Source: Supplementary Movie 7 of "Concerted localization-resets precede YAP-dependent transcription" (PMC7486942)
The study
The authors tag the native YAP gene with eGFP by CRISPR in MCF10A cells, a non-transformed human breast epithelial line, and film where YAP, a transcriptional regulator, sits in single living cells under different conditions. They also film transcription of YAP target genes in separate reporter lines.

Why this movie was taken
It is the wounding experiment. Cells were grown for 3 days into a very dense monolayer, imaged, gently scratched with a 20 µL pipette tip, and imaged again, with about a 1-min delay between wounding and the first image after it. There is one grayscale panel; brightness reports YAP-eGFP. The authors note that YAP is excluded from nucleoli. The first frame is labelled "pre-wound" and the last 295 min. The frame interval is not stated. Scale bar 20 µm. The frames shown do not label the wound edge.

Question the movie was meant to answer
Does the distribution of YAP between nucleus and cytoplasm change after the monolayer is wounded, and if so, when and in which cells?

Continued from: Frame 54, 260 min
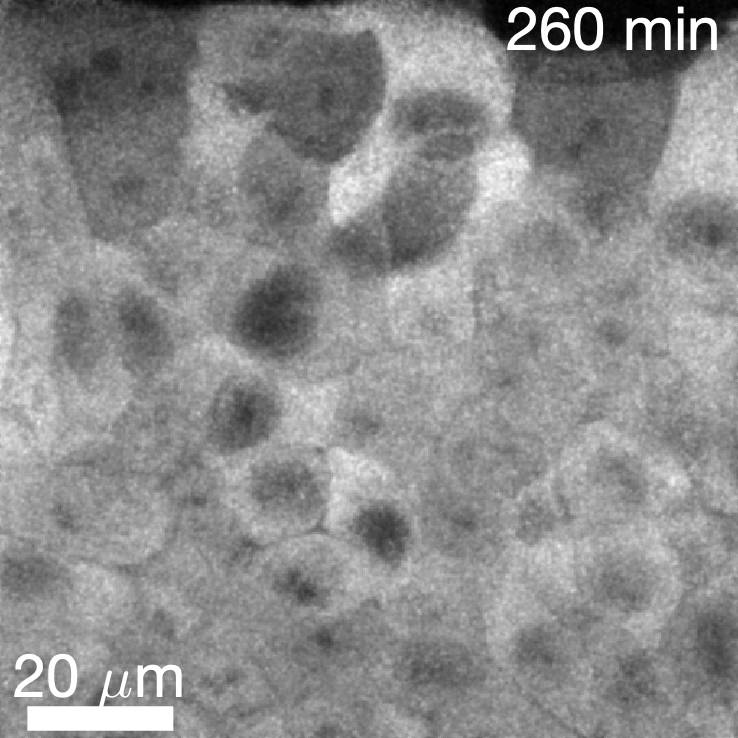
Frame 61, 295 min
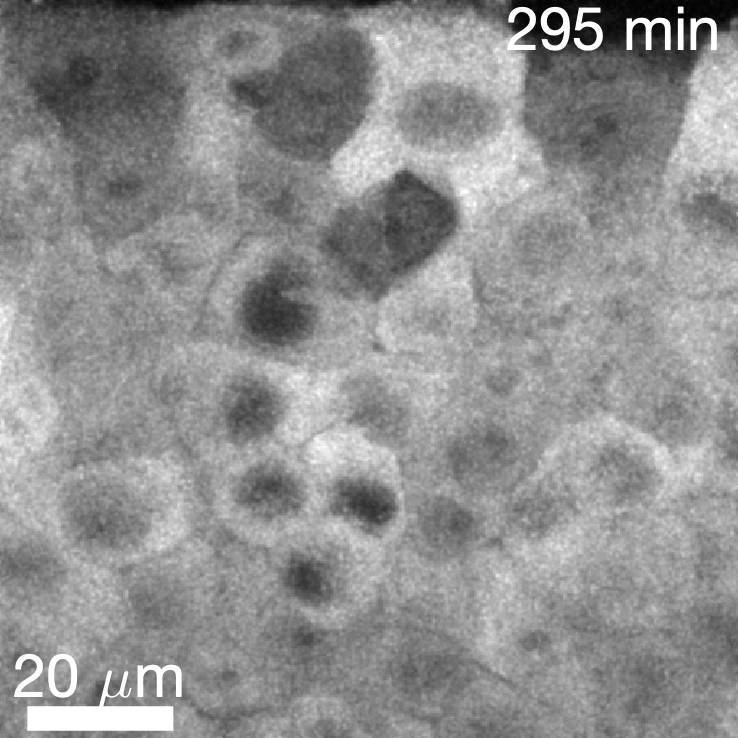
By nearly five hours after wounding, YAP exclusion has returned strongly in some cells but not across the sheet. A subset of nuclei is again sharply dark, while many others remain only mildly YAP-poor or nearly even, far from the uniform exclusion of the intact sheet. Behind the front, one nearly even nucleus becomes a moderately YAP-poor oval by 285 min, and others emerge more clearly, although focus may contribute. In both recent daughters the nuclei darken further, to about half the level of their cytoplasm, so retention or export probably keeps strengthening after envelope rebuilding. The dim edge cells stay nearly even around their nucleoli, without renewed enrichment.

The dim neighbour draws away from the bright migrating cell's nucleus and becomes compact and angular. Bright cytoplasm fills the gap, and the strip across the nucleus is gone, leaving a smooth oval. This could be elastic recovery, but loss of overlap explains it as well. The nucleus excludes YAP before and after.

About 40 µm behind the edge, two YAP-poor nuclear profiles visible at 275 min are gone by 285 min, when a smooth, evenly filled round outline appears there. Another mitotic entry is possible, but no daughters resolve to confirm it.

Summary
YAP shuttles between nucleus and cytoplasm. From other work, crowding and LATS phosphorylation favour cytoplasmic retention, while spreading and tension favour nuclear YAP. Before wounding, this dense sheet excludes YAP from most nuclei, which hold about a third of the cytoplasmic signal. At 0 min several edge nuclei are already YAP-rich, and others become strongly so by 5 min. This pulse mostly fades by 10-20 min, as YAP refills the cytoplasm and cells spread. From about 40-55 min, a slower enrichment builds in some edge cells and weakly in at least one second-row cell. It is clear at 100-115 min, persists to about 155 min and weakens by 195-220 min. One bright migrating cell advances into the wound without visibly concentrating YAP in its nucleus. Two cells behind the edge divide, mixing YAP evenly before their daughters exclude it again. By 295 min edge nuclei are near even. A subset of deeper nuclei is sharply dark again, but many remain only mildly YAP-poor, well short of the pre-wound state.

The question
Yes, YAP distribution changes after wounding, but the movie answers "which cells" only partly. Pre-wound against 0 min shows nuclear YAP in edge cells within roughly a minute; 10-40 min shows its retreat; 55-115 min shows a second, longer enrichment in some edge cells and a second-row cell; 195-220 min shows its decline. Deeper cells respond patchily, without a clear inward wave: exclusion is partial at 5-25 min, weakens further from about 30-75 min and does not recover across the sheet. One cell about 70 µm back became transiently YAP-rich around 130-165 min. Focus, cell thickness and display scaling could contribute to the weaker contrast. Individual cells cannot be matched across the scratch, there is no unwounded control or nuclear marker, and the mechanism is not tested.

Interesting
1. Nuclear YAP rises in two phases separated by an exit. Scratching raises calcium in MCF10A edge cells [PMC5982755], and in the authors' companion movie of this line calcium release empties nuclei of YAP by 15-20 min, with partial return by 55-75 min. Calcium may therefore drive the exit and its rebound, while lost contacts or osmotic change could explain the first entry, and spreading the longer enrichment. I am fairly confident of the timing, but the causes are guesses. Imaging calcium in another colour with a nuclear marker, while blocking PKC, changing osmolarity or inhibiting myosin, would test them.

2. The migrating cell excludes YAP despite free space, ruffling and a neighbour against its nucleus at 205-275 min. Strong LATS activity might override these cues; in other epithelial monolayers YAP responds to density as well as to nuclear shape [PMC11423809]. The exclusion is clear, but it is one cell, and whether its nucleus was truly deformed or only overlapped is not. Three-dimensional imaging of many such cells with LATS inhibition, traction measurements and controlled compression would test this.

3. Division lets YAP mix through the cell, and exclusion returns about 30-35 min later in both cases. In the second division, dark bars at 230-235 min suggest that condensed chromosomes themselves hold little YAP, so any access to target genes would probably come as they decondense and before exclusion returns. The mixing and re-exclusion are well supported; a transcriptional effect is speculative. Imaging YAP with chromatin, envelope and import markers in target-gene reporter lines, wounded and unwounded, would test it.

